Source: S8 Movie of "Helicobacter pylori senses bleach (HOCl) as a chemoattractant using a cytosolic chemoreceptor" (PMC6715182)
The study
The authors ask which chemicals are sensed by TlpD, a chemoreceptor located in the cytosol of this stomach bacterium. They combine assays of purified signalling proteins with videos of swimming bacteria given hypochlorous acid (HOCl, bleach), urea or plain buffer.

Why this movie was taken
It is the buffer control for a tlpABC mutant of strain G27, which lacks the receptors TlpA, TlpB and TlpC and keeps TlpD as its only chemoreceptor. Motile cells in liquid culture medium were mixed 1:1 with PBS buffer (pH 7), placed under a coverslip and filmed at once at 37°C. The whole field has the same solution; there is no point source. Single panel, grey-scale transmitted light (brightfield according to the methods), 20× objective, no fluorescent marker. The methods state 30 s videos at 25 frames per second; this file may be shorter, and no clock is printed. Scale bar 100 µm (printed as "100 uM").

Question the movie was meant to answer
How do these mutant bacteria swim in buffer alone, and how often do they change direction?

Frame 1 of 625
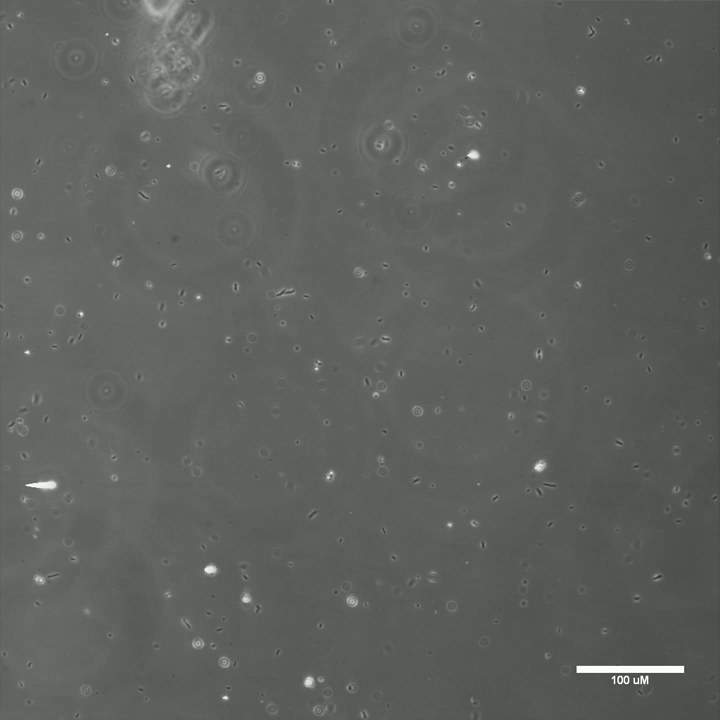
Each short dark rod is a *Helicobacter pylori* cell, a stomach bacterium that swims by spinning a tuft of flagella at one pole. From other work, flagella turning one way push the cell forward, and reversing the motor makes it back up, often onto a new heading. Receptors set how often this happens by controlling the kinase CheA, which phosphorylates CheY; CheY-P then binds the motor and promotes reversal. Attractants generally quiet CheA and lengthen runs, whereas repellents do the opposite.

In this mutant only cytosolic TlpD remains to drive that pathway. Because the PBS mixture is uniform, the cells have no gradient to follow, so the movie tests the baseline: whether TlpD alone supports swimming, and how often cells turn back.

The population starts scattered through the liquid, without gathering at any one place. Sharp rods lie in the focal plane, while pale rings are mostly cells or particles above or below it, so swimmers can leave view by changing depth. Some rods are longer or lie end to end, probably cells nearing division. A large aggregate and several very bright bodies are probably clumped material rather than single swimmers. One still frame cannot separate motile from drifting or stuck cells, nor reveal any reversal.

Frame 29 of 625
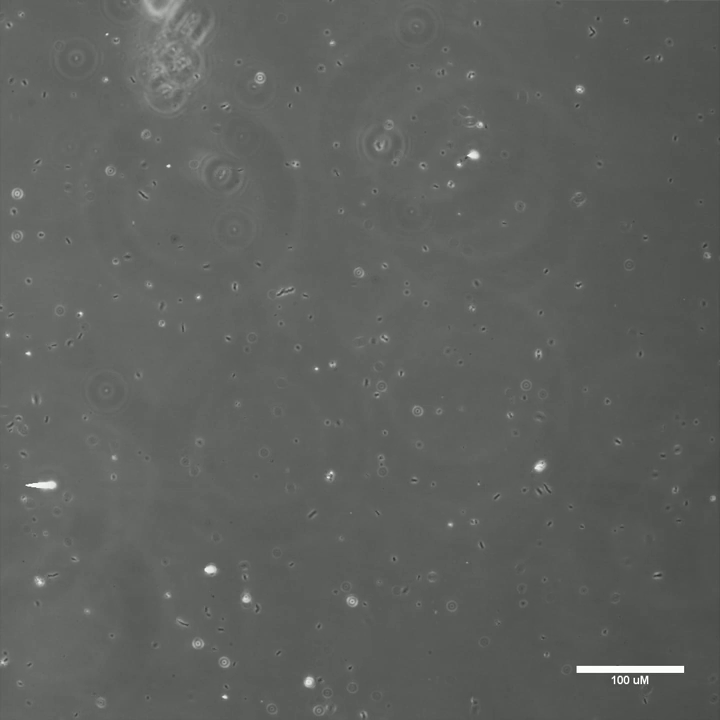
Most of these cells make little headway over this roughly 1.1 s, while a minority appear to swim. Many rods shift by only a few micrometres and pivot; the long rod near the lower-left bright bodies swings back and forth without travelling. That fits Brownian jostling, or cells tethered to the glass or with weakly turning flagella. *H. pylori* typically swims at tens of micrometres per second, so a steady swimmer should have moved many body lengths.

Against this background, a rod appears first on one side of a lower-left bright body and then on the other, and several rods turn up where none lay before. These are probably TlpD-only cells driven by their flagella, some entering the focal plane from another depth. The mutant therefore retains some motility.

One swimmer already shows a reversal. Well below and right of the chain of end-to-end rods, a rod swims along its own length for about 25-30 µm, halts, then backs down nearly the same line for roughly 10 µm with its body angle little changed. Backing up without turning round is what a motor switching direction produces, probably after CheY-P binding. The large aggregate and brightest bodies stay put, supporting their reading as clumped material, and no shared heading emerges.

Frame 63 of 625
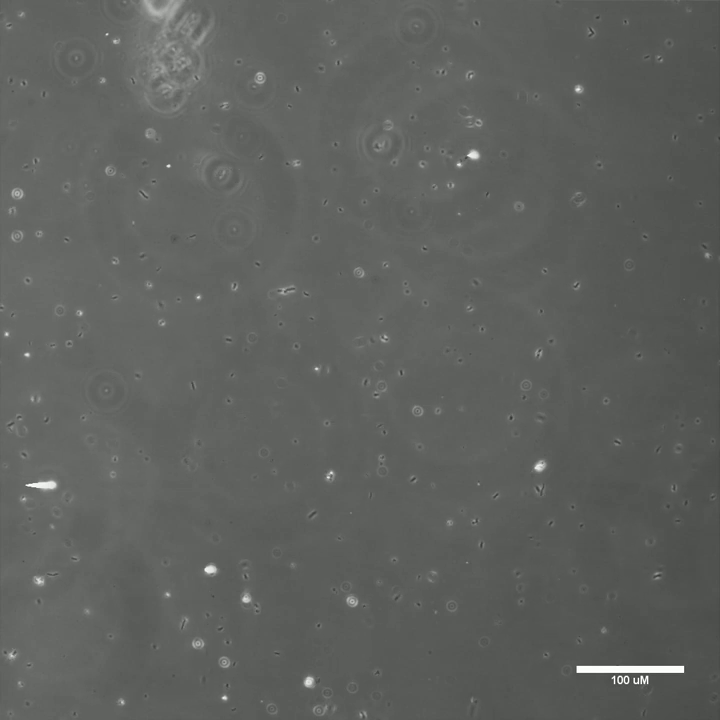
At least one TlpD-only cell is now clearly swimming. Below and left of the chain of end-to-end rods, a rod advances lengthwise at a fairly even pace, covering about 50 µm in roughly 1.4 s, near 40 µm/s if playback is real time. A long-axis path this straight and fast needs flagellar thrust, so a cell lacking TlpA, TlpB and TlpC can still swim well. It shows no stop or reversal, as expected if CheY-P rarely switched its motor in this window, but one short run cannot give a population rate.

The long rod near the lower-left bright bodies holds its angle, swings by close to a right angle within about 0.25 s, then holds again almost in place. That is too abrupt for Brownian rotation of so long a cell, so my earlier jostling explanation fits it poorly; it is probably attached or pushed by its own flagella. Many other rods still barely travel.

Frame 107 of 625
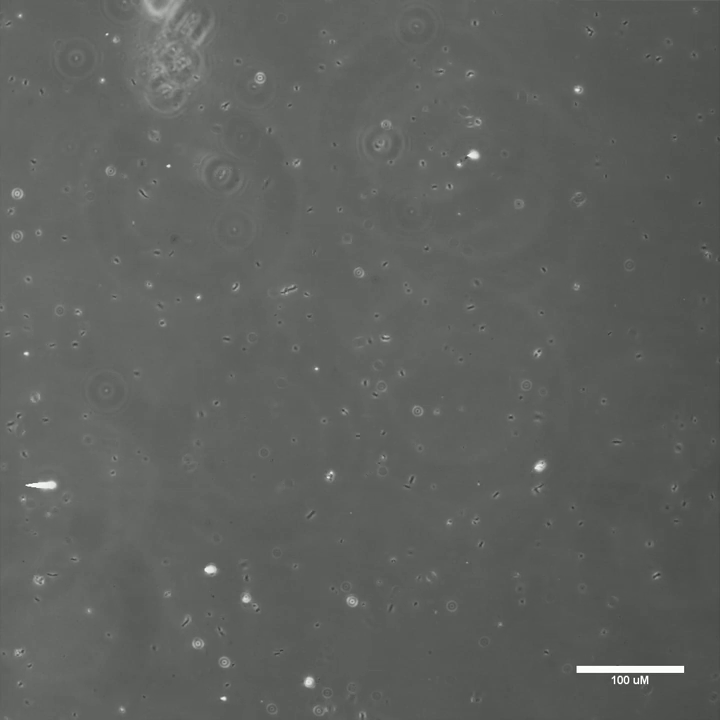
A second TlpD-only cell now makes a long run, and it changes heading without reversing. Starting above and left of the end-to-end chain, it covers roughly 85 µm in 1.8 s, near 50 µm/s. Its path bends gradually and its body turns with it, so flagellar thrust stays directed along the cell while the heading drifts. A reversal should instead give a stop and a backward track, and none appears. The bend probably comes from rotational diffusion, cell curvature or drag near the glass. The cell fades at the end, probably leaving the focal plane.

Other rods swim more slowly: two keep nearly straight courses at about 15 µm/s, and another comes into focus and swims away. Their different headings fit a uniform medium. The chain and many single rods only rock in place, so motility is uneven. This long run shows that CheY-P can leave a motor unswitched for nearly 2 s, but fast, long tracks are the easiest to notice and cannot stand for the population's reversal rate.

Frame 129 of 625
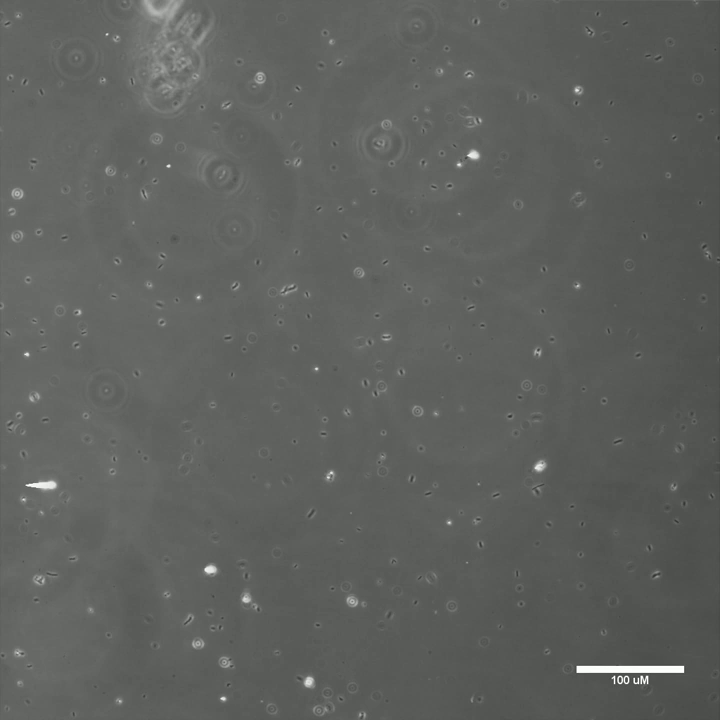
Two TlpD-only cells reverse in this interval, so the motor does switch in buffer. The clearest is well below and right of the end-to-end chain: a rod runs about 28 µm at near 40 µm/s, turns round within about 0.1 s and heads back at about the same speed, with its body still lying along the path. The prompt return without a turn of the body fits a flagellar motor changing direction, probably after CheY-P binding.

Above and left of the chain, the right-hand rod of a close pair first moves slowly away from its partner for about 0.6 s. It then heads off the other way along its own length and passes beneath the partner, covering about 15 µm in the last 0.3 s, near 50 µm/s. It was already moving outward before it came back, so a reversal explains this better than release from the glass. From other work, *H. pylori* alternates faster and slower swimming with each reversal (PMC7834020), which the slow outward leg and fast return would fit.

Another rod, farther from the chain, keeps a straight course at only about 9 µm/s, probably with weaker thrust or more drag near glass. A nearby pale ring sharpens into a rod almost in place, supporting the view that some rings are cells at another depth or standing end-on. Most others only pivot.

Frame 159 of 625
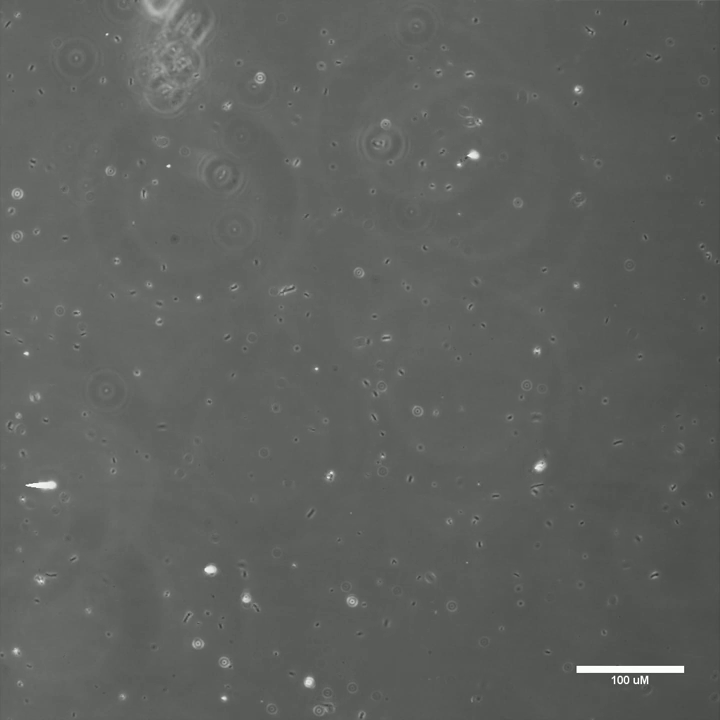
A TlpD-only cell well below and right of the end-to-end chain reverses for a second time, completing an out, back and out again sequence. The rod that had just turned round swims back about 25 µm in all, then switches at once and heads forward again for roughly 30 µm, at near 40 µm/s in both directions. Runs of only about half a second between switches suggest that TlpD alone keeps CheA active enough for frequent switching in buffer, with CheY-P as the probable link.

Another full reversal comes from a cell just above the chain. The left rod of a loose pair swims down and away from its partner for about 25 µm in the first 0.8 s, then retraces roughly half that distance in the last 0.4 s, near 30 µm/s. Its partner hardly moves, so bulk flow is an unlikely cause.

Below and right of the chain, another rod travels about 25 µm, then holds nearly in place. That could be a pause, or the cell catching on the glass. The chain and most single rods still only pivot, so the reversal rate must be judged from the swimming minority.

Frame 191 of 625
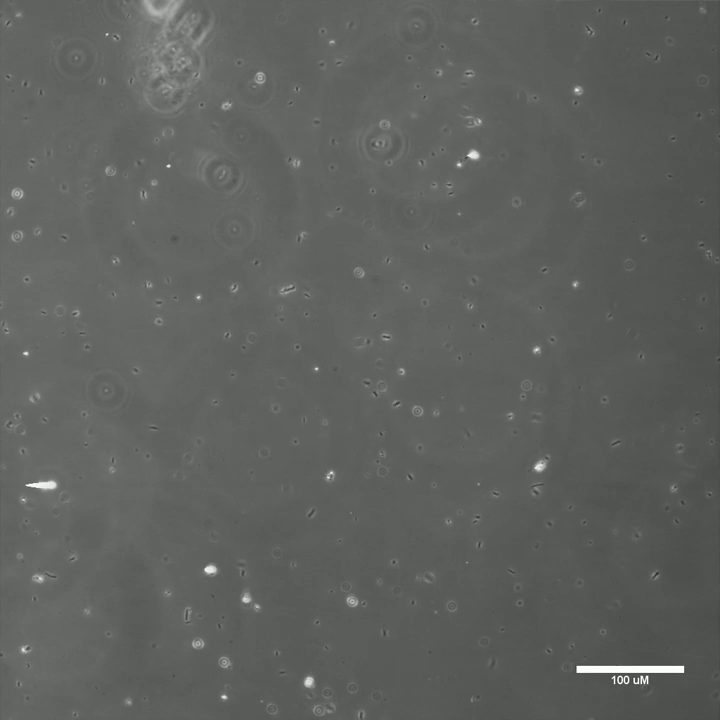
The candidate reverser above the end-to-end chain probably changes direction again. After its backward run this TlpD-only cell stays almost in place for about 0.6 s, then a rod swims down and away from the partner, covering roughly 20 µm in the next 0.6 s, near 30 µm/s. The partner again hardly moves, so flow cannot explain this. A second cell comes into focus just below and briefly overlaps the first, however, so which of them makes the downward run is uncertain.

A clearer reversal occurs left of and below the chain. A rod that had been swimming away at only about 20 µm/s stops and heads back, gathering speed by the end of the interval. Near the upper-left edge another cell shuttles back and forth over about 5-10 µm several times within a second or so. Alternating thrust of this kind is what motors switching as CheY-P binds and is lost would produce.

Below and right of the chain, another rod holds position, turns by a large angle, then leaves on the new heading at about 30 µm/s. This could be a motor reversal or a release from the glass. The chain and most single rods still only rock or creep.

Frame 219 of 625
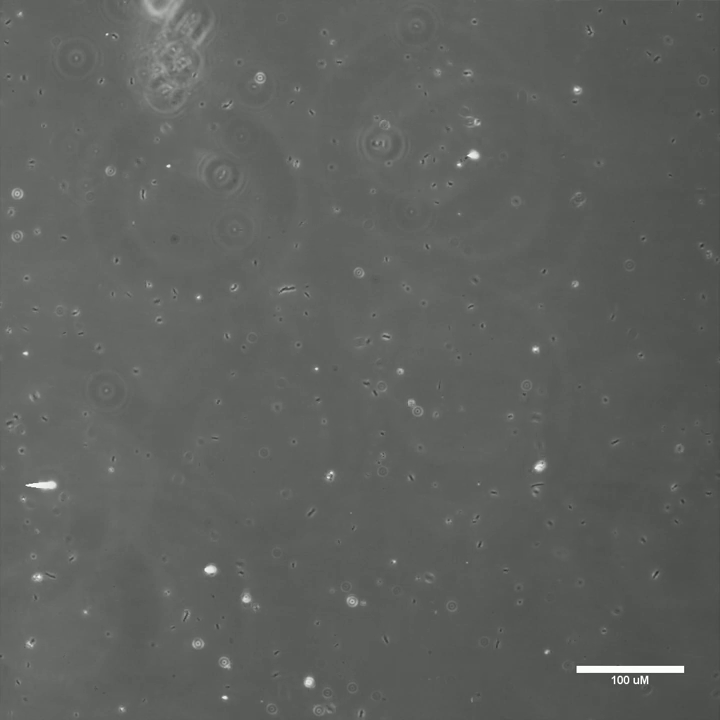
The TlpD-only cells above the end-to-end chain keep changing direction. Two rods that lay against each other move apart, one up and one down; the lower one swims down about 15 µm, turns at roughly the midpoint of the interval, and backs up several micrometres, while the upper keeps rising. Opposite movements and a backward track cannot come from bulk flow, so motor switching is the likely cause in the lower cell. I cannot tell which of the two was the earlier reverser. Near the upper-left edge, the shuttling cell also turns back again.

Left of and below the chain, the cell that had turned round now runs forward without a break, covering about 58 µm in 1.1 s at near 52 µm/s. It had approached at about 20 µm/s, so the two directions differ in speed. From other work, *H. pylori* swims about 1.5 times faster when its flagella push than when they pull (PMC7834020), so this is probably the pushing mode.

Below and right of the chain, a rod holds position, then advances roughly 13 µm toward a ring-shaped neighbour while turning from dark to bright, probably tilting as it swims slowly. The chain flexes in place and most rods only pivot; such cells reveal little about CheY-P, since a reversing motor shows only when thrust moves the body.

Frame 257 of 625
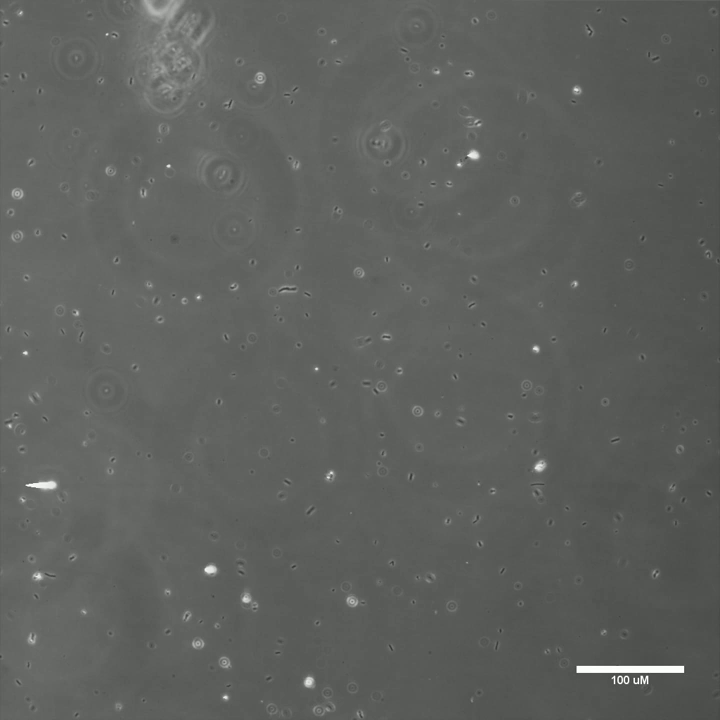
Some TlpD-only cells run without a break while neighbours reverse. The cell that turned round left of and below the end-to-end chain curves past beneath the chain, adding nearly 80 µm in 1.5 s at about 52 µm/s; its one-way run has now lasted about 3 s. A motor can evidently stay unswitched that long.

Of the two rods above the chain, the lower first continues up a few micrometres, then reverses and swims down about 25 µm in under a second before halting. The upper drifts one way, reverses near the end of the interval and starts back. Farther to the lower right of the chain, another rod swims in, halts and backs up at about 30 µm/s. Several switches within 1.5 s point to an active CheA-CheY pathway under TlpD alone.

Below and right of the chain, the rod that approached the ring-shaped body crosses its outline over about 0.8 s, at only 10-15 µm/s, then leaves it. The ring stays put, so the two probably lie at different depths. A rod farther along that line could be the same cell, now faster.

The chain bends, then lies straighter with its rods still together, as expected if they are undivided or adhering. Many singles only tilt or pivot, and after about 10 s no gathering appears.

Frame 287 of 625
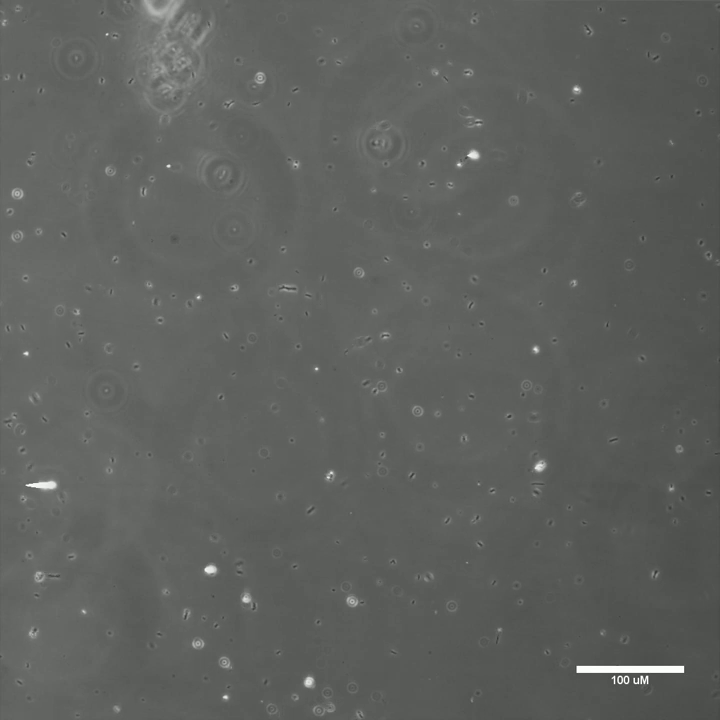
A TlpD-only cell above the end-to-end chain reverses again rather than merely pausing. It moves sideways about 10 µm, stops, then swims back past its starting line and down for roughly 25 µm at up to about 28 µm/s before slowing. Moving away from its own previous heading straight after the stop fits a CheY-P-driven motor switch better than brief sticking. Another cell, above and to the right, also turns back, at 20-27 µm/s each way.

To the right of the first cell, a rod comes into view and swims down toward the chain's end at about 50-60 µm/s for 0.6 s, then slows sharply. This again shows that strong swimming does not require TlpA, TlpB or TlpC. A slower rod, below and right of the chain, covers about 16 µm at 14 µm/s while turning bright and then dark, probably as it tilts or changes depth.

The chain flexes and many singles rock in place. Stops without a backward track should still not be scored as reversals.

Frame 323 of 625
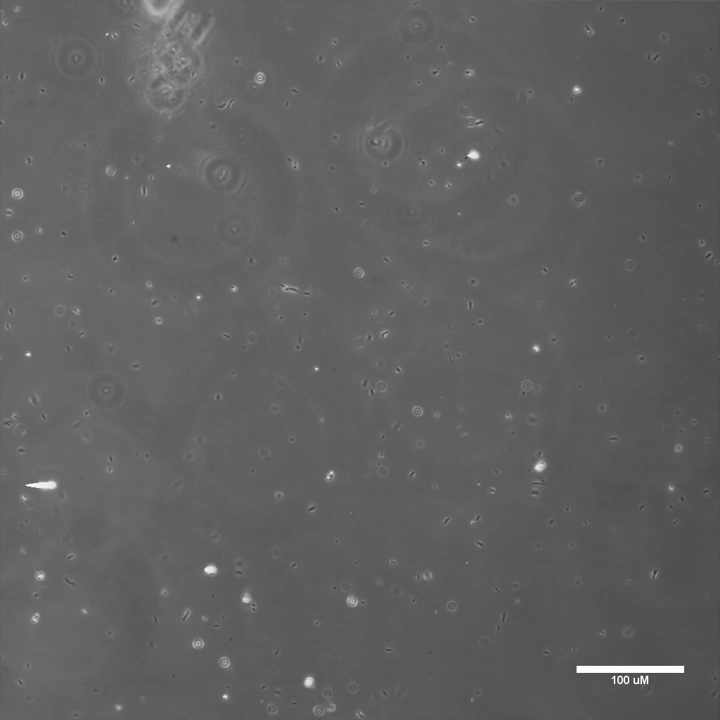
Fast TlpD-only swimmers reverse clearly in this interval. Far to the lower right of the end-to-end chain, a cell comes into focus, runs up and away, backs down its own path for about 10 µm, then goes forward again, at near 30 µm/s each way, all within about 0.8 s. Nearer the chain, the rod that had reversed earlier runs on about 15 µm, turns round, and swims back past its starting point. Two directions along one line, with the body kept along it, fit motors that CheY-P switches back and forth.

Near the lower-left edge, the long rod that was almost touching a bright, clumped body moves off roughly along its own length, covering about 15 µm in 1.4 s, near 10 µm/s, with no backtracking. Brownian motion would carry a rod this size only a micrometre or so in that time, and the body stays put, so flagellar thrust is the likely cause. The low speed probably reflects its length, drag near the glass or weak motors. A second bright body below it climbs steadily by a similar distance, although nearby cells stay put, so an attached swimmer may be pushing it.

The end-to-end chain only tilts slightly. Several rods vanish, probably through changes of depth or swimming away, which would hide some switches from a count.

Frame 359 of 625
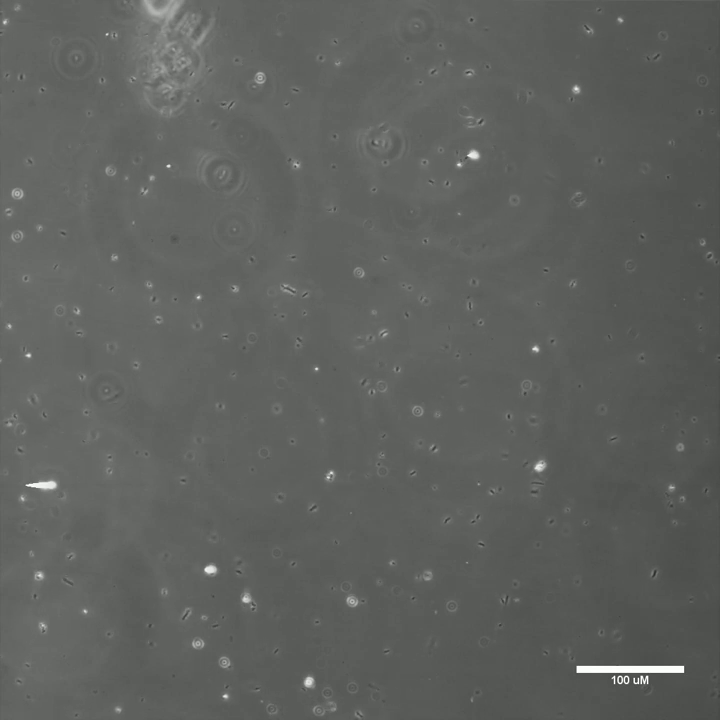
The long TlpD-only cell that was swimming away from the bright body near the lower-left edge has stalled. It stays within a few micrometres for 1.4 s while its body swings back and forth. Because it does not backtrack, this is a pause rather than a scorable reversal. Its rocking probably reflects flagellar torque on a cell caught near the glass, with some Brownian motion.

Just below, a second bright body turns round. It climbs a further few micrometres for about 0.7 s, then moves down and to the right by roughly 13 µm. Its neighbours stay put, so flow is unlikely; a tilted cell, or a small clump pushed by an attached swimmer whose motor reversed, would do this. Brightness alone therefore does not mark inert material, as I had assumed. Near the left edge farther up, a rod that had been swimming up and away also turns back and leaves downward, a clearer single-cell reversal.

A pale rod reaches the edge of a ringed body at about 40 µm/s, then slows to about 12 µm/s without turning back. The chain's right-hand rod pivots out of line, so it is probably a separate or loosely attached cell.

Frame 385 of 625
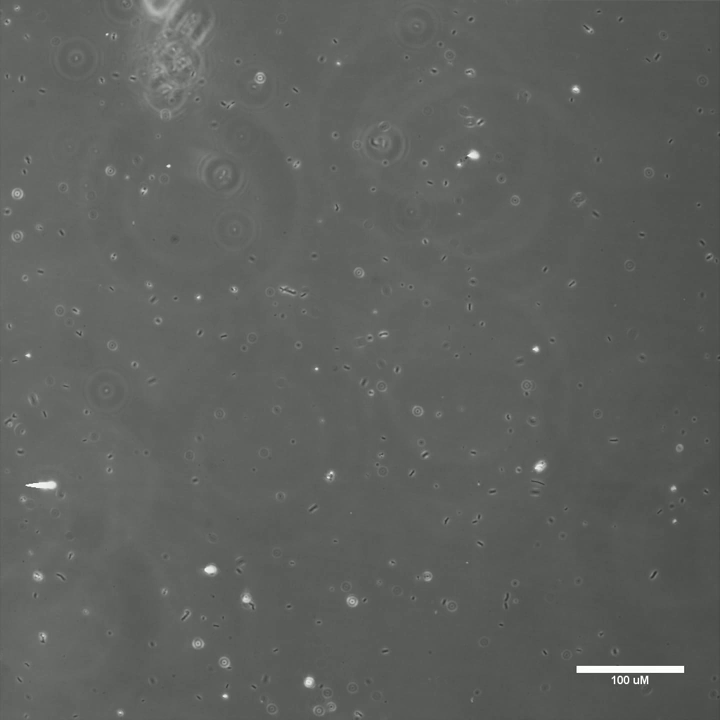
The long TlpD-only cell near the lower-left bright body now moves back toward it, making a likely reversal separated by a pause. It holds still for about 0.2 s, then slides roughly 8 µm along its own length at about 10 µm/s, matching its earlier outward speed. My note that it did not backtrack therefore covered only the stall. A motor switching after CheY-P binding fits this retreat, with drag near the glass perhaps hiding the switch itself; recoil of a cell still caught on the glass remains possible.

The second bright body moves about 10 µm further downward, mostly in the first 0.4 s, then nearly stops. Nearby material stays put, which again argues for propulsion rather than flow.

The pale rod at the ringed body moves slowly for about 0.5 s, then leaves at 40-50 µm/s, so its slowing was temporary. Most other cells still rock or creep.

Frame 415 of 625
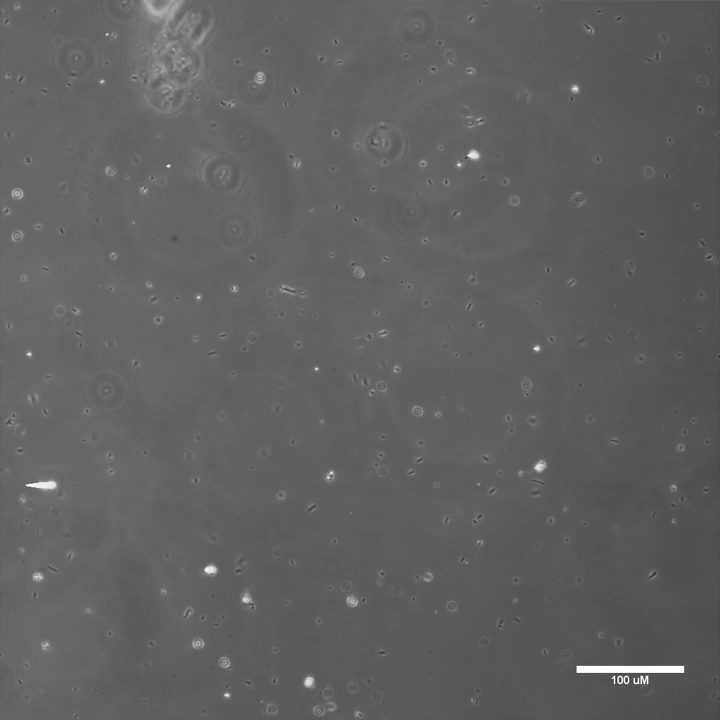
The TlpD-only cell near the lower-left bright body keeps moving back the way it came, which strengthens the reversal reading. It shifts another 10 µm or so over 1.2 s, at about the speed of its retreat, and ends beside the body it left. Across both intervals it has returned about as far as it went out, more than elastic recoil of a tethered cell should give, so a motor switch after CheY-P binding is now the better explanation.

A faster reversal occurs well below and right of the end-to-end chain. A rod that had been swimming left at about 25 µm/s stops near the start of the interval and goes back along its line for nearly 20 µm, its body still lying along the path. Nearer the chain, a rod swims up to a stationary rod at about 40 µm/s, touches it so that the two form a V, then slips back several micrometres. That could be a reversal, or simply a rebound from contact.

To the left, the pale rod that had left the ringed body swims straight on for about 62 µm at 52 µm/s without backtracking. Most other cells only pivot.

